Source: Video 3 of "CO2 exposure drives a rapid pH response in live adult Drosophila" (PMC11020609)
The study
The authors give living, intact adult female flies a one-minute pulse of 100% CO2 and image a genetically encoded pH sensor in the ovary through the ventral abdominal cuticle. They compare control flies with flies lacking the Imaginal disc growth factors (Idgf-null).

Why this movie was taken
It is one of 11 control (y w;; tpHusion) flies. The sensor, tpHusion, is expressed ubiquitously from a tubulin promoter and tethered to the plasma membrane. It joins superecliptic pHluorin (green, brighter at higher pH) to FusionRed (magenta, relatively insensitive to pH). Single merged panel, confocal. The yellow outline marks the main-body follicle cells of an egg chamber, where the intensity of each channel was measured. The fly is glued to a coverslip, slightly flattened, in a CO2 chamber. CO2 is turned on at 1 min and off at 2 min. One frame every 15 s, clock 00:00 to 10:00 min:sec. Scale bar 50 µm.

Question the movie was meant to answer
Does the green signal, relative to magenta, change in the follicle cells over the recording, and if so when and by how much?

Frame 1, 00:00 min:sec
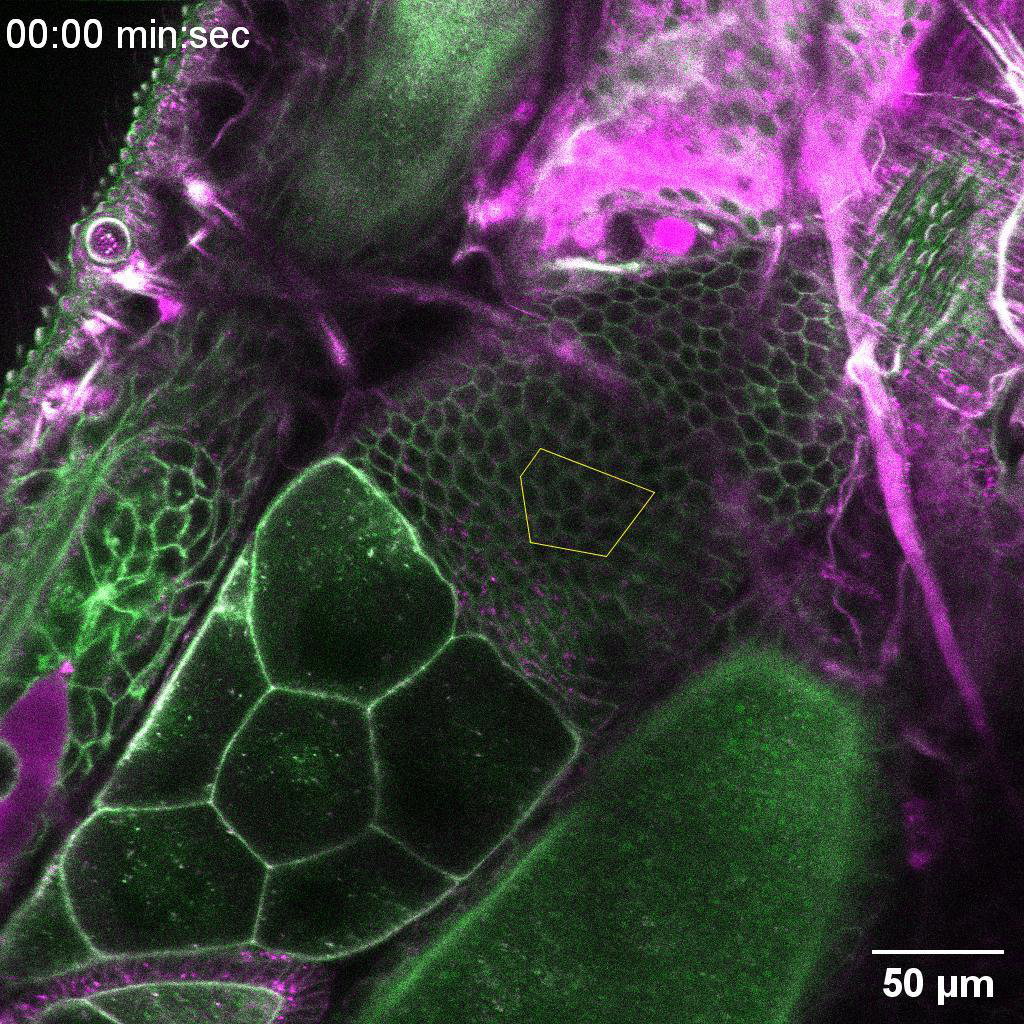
The living ovary is at its air-breathing baseline, a minute before CO2. In the egg chamber with large polygonal germline cells, these are nurse cells, which supply the growing oocyte. Beside them, an epithelium of small, tightly packed follicle cells appears face-on as a honeycomb. The outlined main-body cells probably cover the same chamber's oocyte. The neighbouring large, smooth, diffusely glowing body is probably a later, yolk-filled oocyte, whose glow may be partly autofluorescence.

Membrane-tethered tpHusion reports the pH of the cytoplasm just beneath the membrane. Cells normally hold this pH steady with buffers and with transporters that extrude acid or import bicarbonate. CO2 should enter through the tracheae, cross membranes and hydrate to carbonic acid, releasing protons. That would dim pHluorin while sparing FusionRed, and washout plus acid extrusion could then restore it. The pulse tests how far pH falls and how well cells recover.

For now, pHluorin is visible along nurse-cell and follicle-cell borders, so it is not fully quenched. It is faint in the outlined patch, perhaps because those membranes lie slightly out of focus. FusionRed-dominated puncta near the nurse cells may be acidic endosomes or lysosomes. One merged frame sets a reference but cannot give absolute pH.

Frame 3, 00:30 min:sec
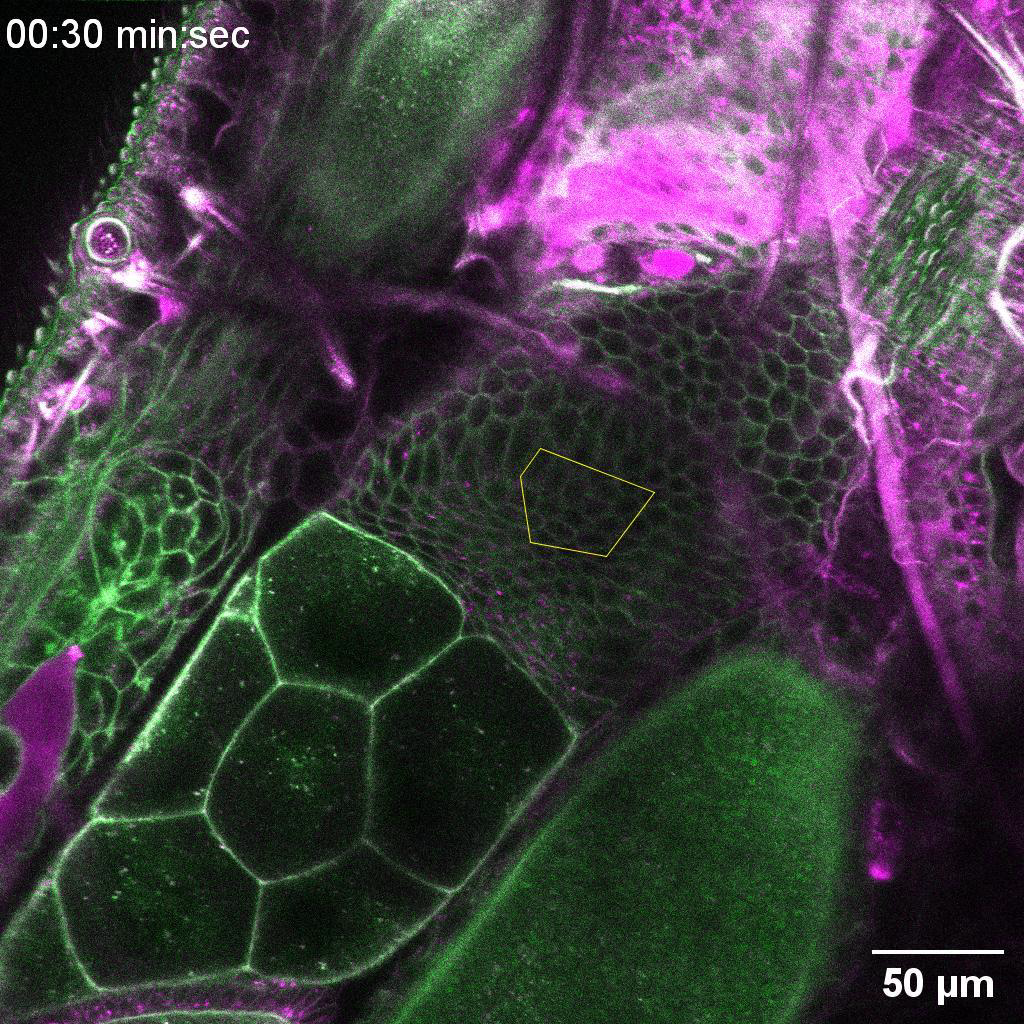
The follicle cells are still breathing air, and their pH appears steady: pHluorin relative to FusionRed shows no clear change along their borders or along nurse-cell membranes. That gives a baseline against which to judge the CO2 response.

What changes is mechanical. The uppermost nurse cell's pointed end flattens and draws back step by step over the 30 s, by about 20 µm, while its opposite border hardly moves. The neighbouring follicle cells shift, and some look more elongated near the nurse cells. Drosophila ovarioles and ovaries are wrapped in contractile muscle sheaths, so muscle squeezing is the likely cause, though gut or abdominal movement could also push the chamber. Tilting through the optical plane could account for part of the shape change, so this need not be true cell shrinkage.

As the tissue slides, the fixed outline samples slightly different membranes. FusionRed therefore matters: movement or defocus should affect both fluorophores, whereas acidification should dim mainly pHluorin.

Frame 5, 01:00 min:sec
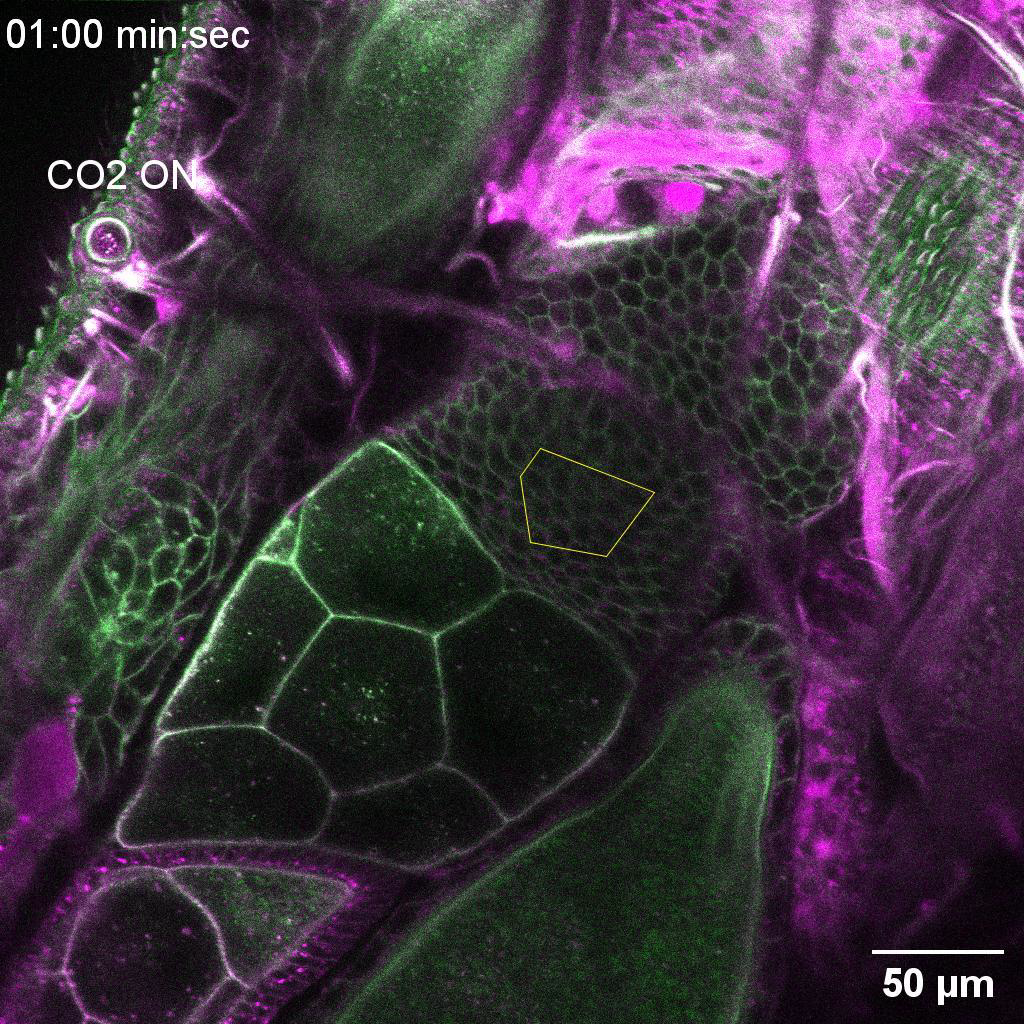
The ovary is caught just as CO2 reaches it, and its germline already reads as acidified. In the frame where CO2 is switched on, pHluorin relative to FusionRed has dropped by about a quarter across the nurse cells, the neighbouring oocyte and the small cells beside them, while the outlined follicle cells dip only slightly, by about 6%. The uppermost nurse cell keeps strong pHluorin. The loss deepens steadily from the first-scanned to the last-scanned part of the frame, so the anterior nurse cells were probably imaged several seconds further into the gas; a truly faster germline response cannot be separated from that. FusionRed holds, so the change is one of pH rather than depth.

The ovary also reverses its earlier retraction. By 00:45 the most anterior nurse cells are squashed and the tip has begun to return. By 01:00 the chamber has advanced about 35 µm in all toward its oocyte end, its tip is pointed again, and a younger chamber follows. The neighbouring oocyte withdraws, and the follicle cells regain rounder outlines. The reversal starts in air, so muscle squeezing is its likely cause, but most of the advance falls in the interval that ends with CO2 onset, so a startle reaction to the gas may have added to it.

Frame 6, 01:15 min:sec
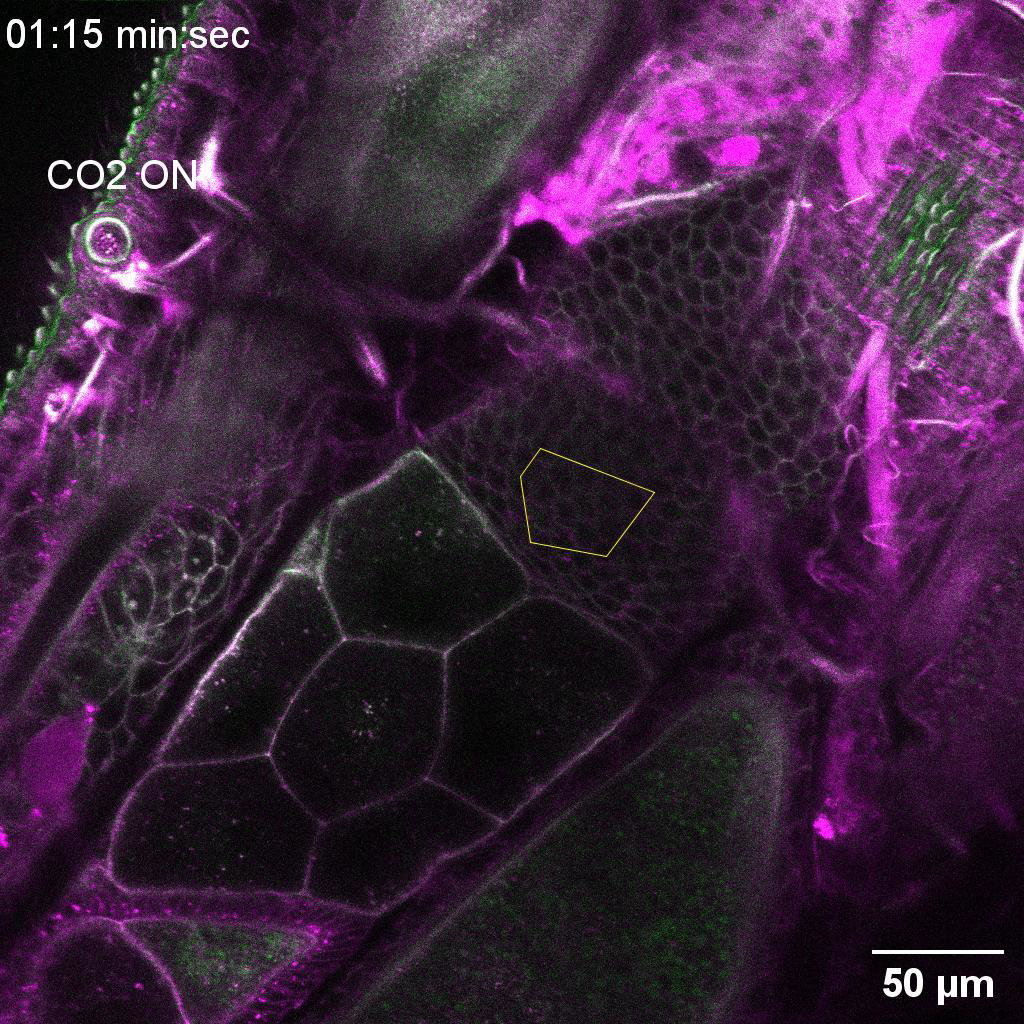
The follicle cells have acidified within 15 s of CO2 onset. In the outlined patch pHluorin relative to FusionRed falls by nearly 40% from baseline, and the wider follicle-cell borders turn greyish or FusionRed-dominated. The uppermost nurse cell, still rich in pHluorin at 01:00, loses most of it, the other nurse cells drop further, and the younger chambers dim too. FusionRed persists on these membranes and the cuticle's outer rim keeps its green glow, so defocus or a general loss of detection is unlikely.

Such a fast drop, shared by germline and soma, fits CO2 delivered through tracheae, crossing membranes and releasing protons faster than buffers and acid extruders can cope. Carbonic anhydrase probably speeds this. The oocyte's remaining granular green glow fits yolk autofluorescence.

The chamber shifts again, its tip by about 15 µm, so ovary movement continues into CO2.

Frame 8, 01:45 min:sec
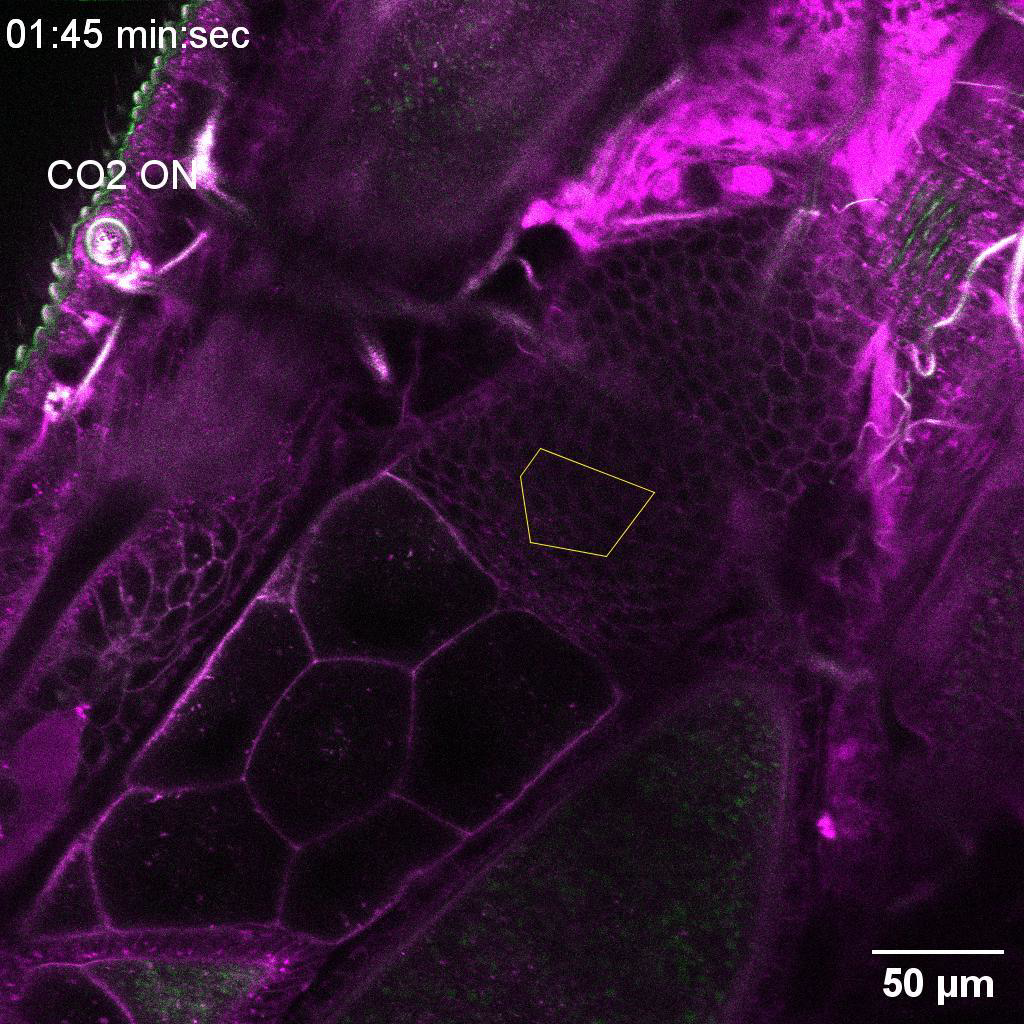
The ovary is still acidifying 45 s into CO2, with no sign of recovery yet, but the fall is levelling off. In the outlined follicle cells pHluorin relative to FusionRed drops to less than half its baseline by 01:30 and to about a third by 01:45, each step smaller than the last, and the wider follicle-cell borders become almost purely FusionRed. The uppermost nurse cell and the cluster of small cells beside it keep some pHluorin at 01:30, then lose most of it. Cells are probably nearing equilibrium with the CO2 around them, but pHluorin is now so close to background that further acidification would be hard to see.

The large neighbouring bodies also lose much of their diffuse glow while green granules persist, so that glow was partly pH-sensitive pHluorin; the granules still fit autofluorescence.

The nurse-cell cluster slides about 15 µm away from its oocyte end, mostly before 01:30, with its cells largely keeping their shapes. That suggests the chamber is being carried rather than squeezed. The slowing could reflect muscle relaxation under CO2, but this interval is too short to tell.

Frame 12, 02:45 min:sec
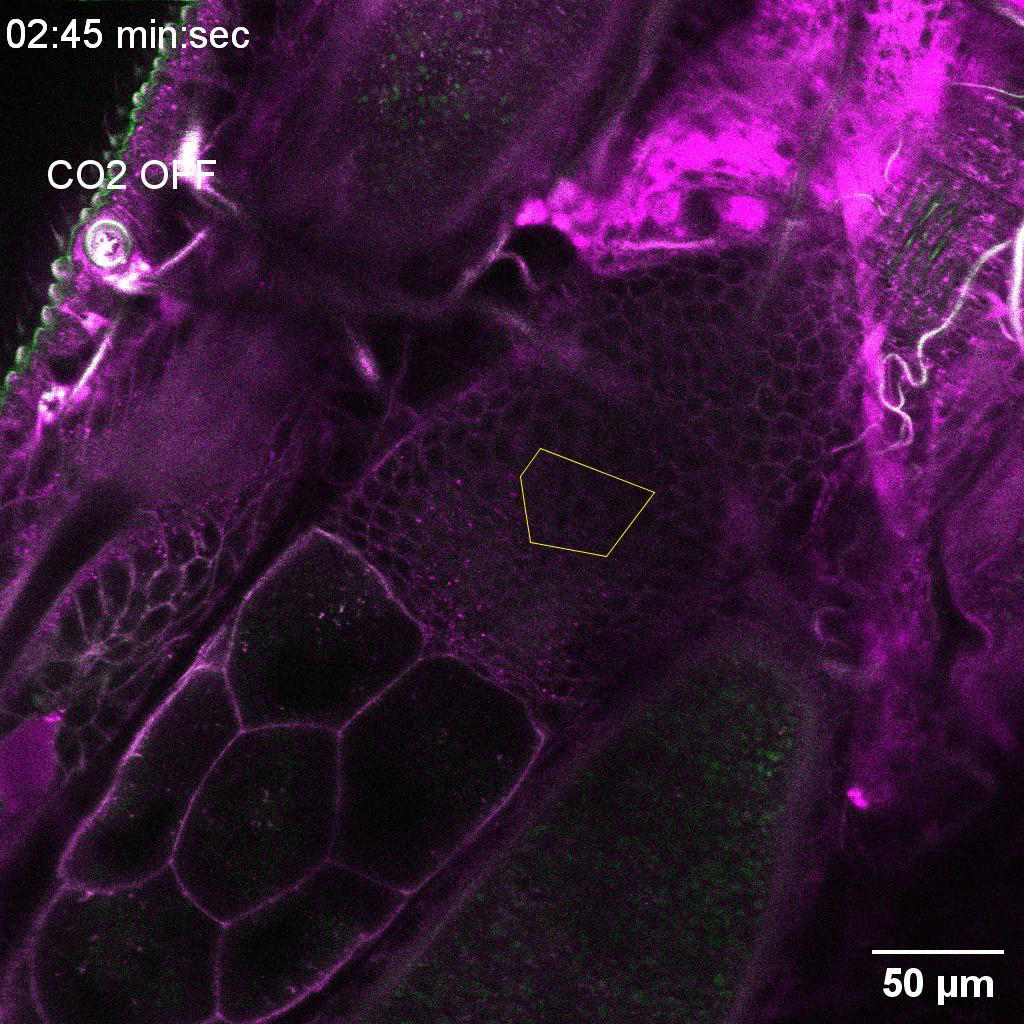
The ovary turns from acidification to recovery as soon as CO2 is shut off, although it still looks acid. pHluorin relative to FusionRed is lowest at 02:00. By 02:15 it has begun to rise in the outlined follicle cells, the wider honeycomb, the nurse cells, the oocyte and the small flanking cells alike, and by 02:45 each has regained roughly 12 to 16% of what it lost. Borders remain FusionRed-dominated, and the small flanking cells look paler first mainly because their resting pHluorin is brighter. FusionRed is steady meanwhile, so this is not refocusing. A shared, immediate but slow rise fits CO2 leaving tissue and haemolymph gradually, with acid extruders working against what remains.

Movement restarts too. The nurse-cell cluster is almost motionless up to 02:00, then slides away from its oocyte end again, slowly at first and fastest after 02:30, about 35 µm in all. That pause and restart strengthens the idea that CO2 briefly suppressed contraction. How is unclear: ovary and ovariole muscles have their own myogenic rhythms, and the ovary's sheath lacks detectable glutamate receptors (PMC1526757), so acid or CO2 may act on the muscle itself, or the abdominal body wall may have relaxed. Chance timing is also possible.

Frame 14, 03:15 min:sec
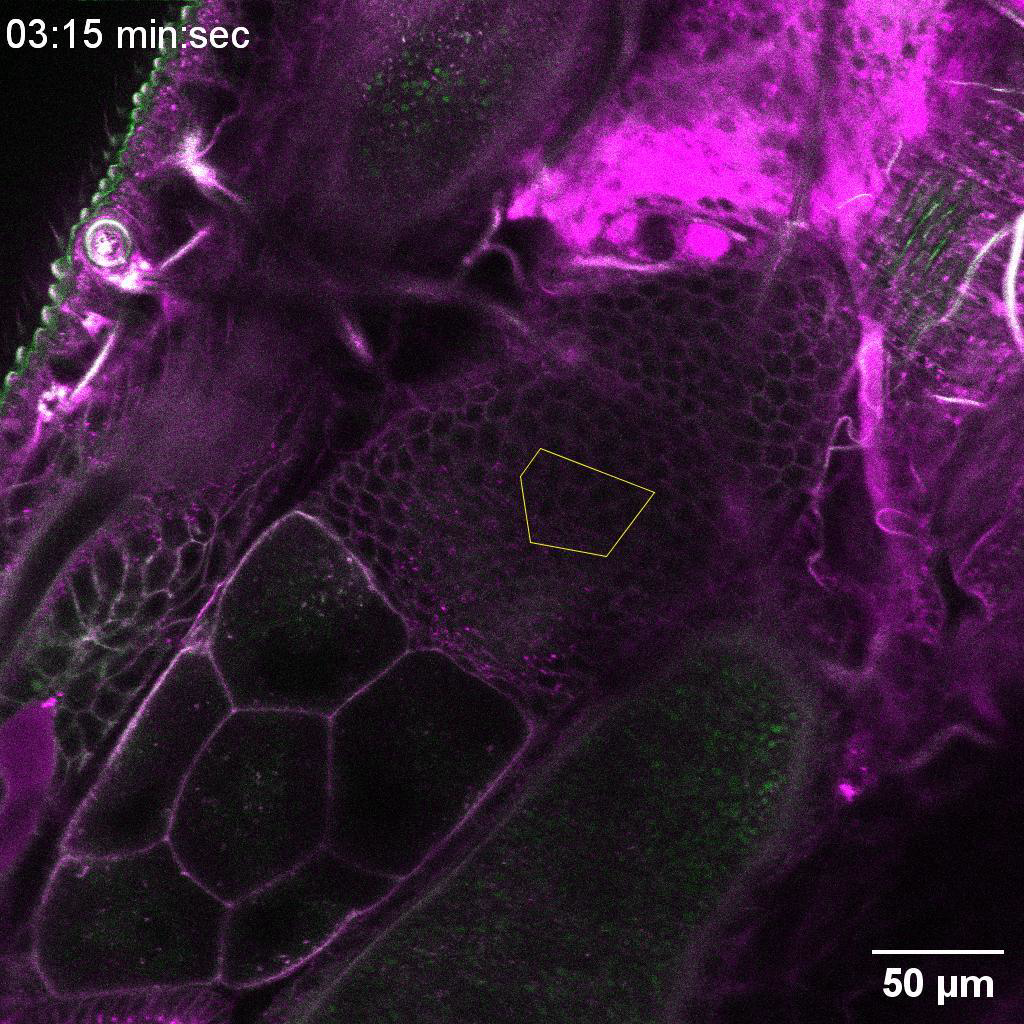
The ovary's recovery from the acid load becomes visible by eye, though it is still partial. The small cells flanking the nurse cells now have distinctly pale borders, the follicle-cell honeycomb beyond the outlined patch turns from FusionRed-dominated to greyer, and nurse-cell membranes become paler. The outlined follicle cells look scarcely changed but are rising too: they have regained about a fifth of the pHluorin balance they lost, against a quarter or slightly more in nurse cells and small flanking cells. So tissues recover together, with only a modest lead in the germline and flanking cells.

As CO2 leaves, protons recombine with bicarbonate to form more CO2, so pH can rise passively; acid extruders probably add to this. The climb is far slower than the fall, which suggests that clearance limits recovery. Small local differences could reflect tracheal supply or transport capacity, though some sharper borders come from refocusing.

The nurse-cell cluster shifts sideways about 8 µm by 03:00, then advances about 8 µm toward its oocyte end as neighbouring tracheal branches are displaced. Ovary movement has therefore changed direction, consistent with renewed muscle activity.

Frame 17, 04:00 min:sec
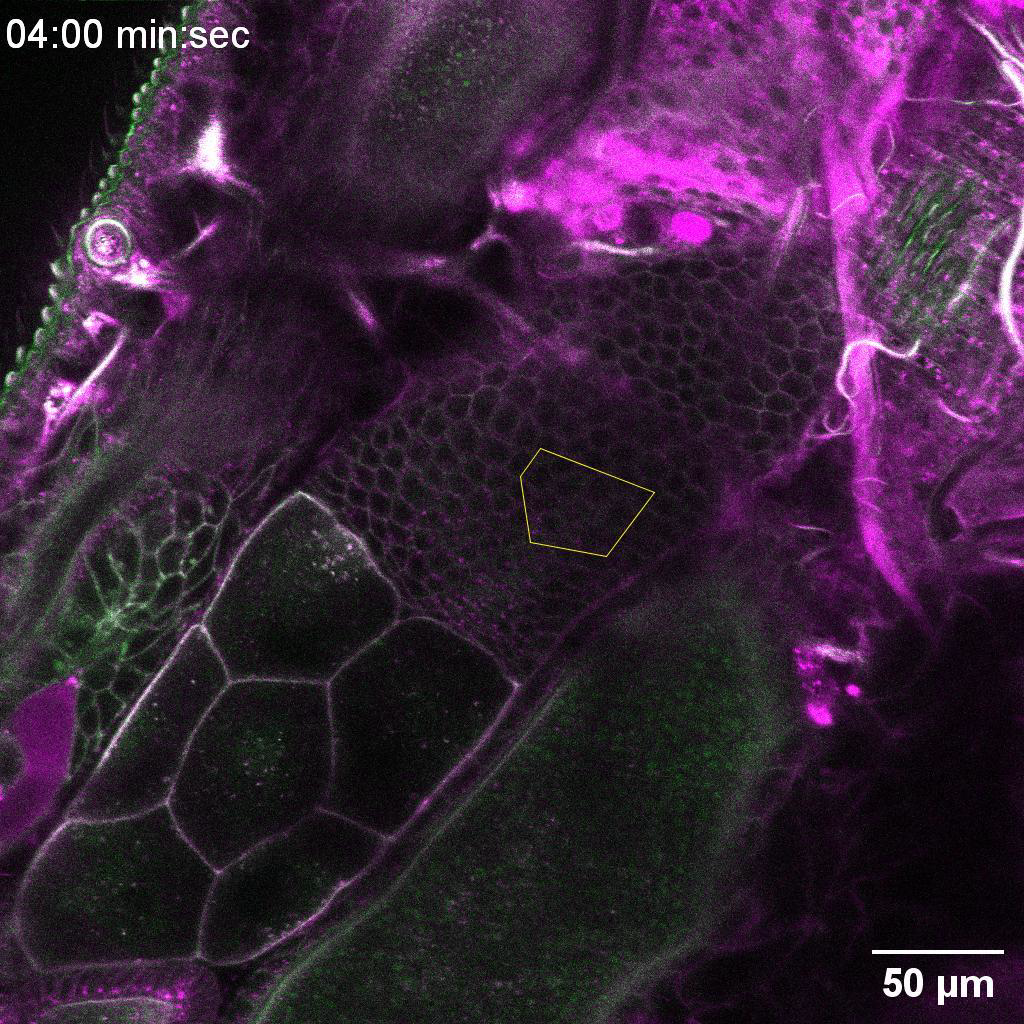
Recovery from the acid load continues in soma and germline together, two minutes after CO2 was shut off. The small epithelial cells flanking the nurse cells look furthest along, with clearly pHluorin-rich borders, but they also had the brightest pHluorin at rest: they and the nurse cells have regained about half of the balance they lost. The outlined follicle cells and the wider honeycomb have regained nearly 40%, so they lag, though less than their faint, greyish borders suggest. FusionRed stays nearly level, so refocusing explains little of this.

A gradual rise in tissues this different fits continuing CO2 clearance, probably with acid extruders, such as sodium-proton exchangers and bicarbonate importers, removing what remains. Blocking sodium-proton exchangers and sodium channels with amiloride acidifies isolated follicle epithelium (PMC7341674), so such extruders are plausible here. The merged signal cannot separate these routes.

The nurse-cell cluster advances about 13 µm toward its oocyte end by 03:45, then shifts slightly sideways. The neighbouring oocyte moves the same way, so the ovary is probably being carried by muscle or abdominal movement, rather than one chamber being squeezed.

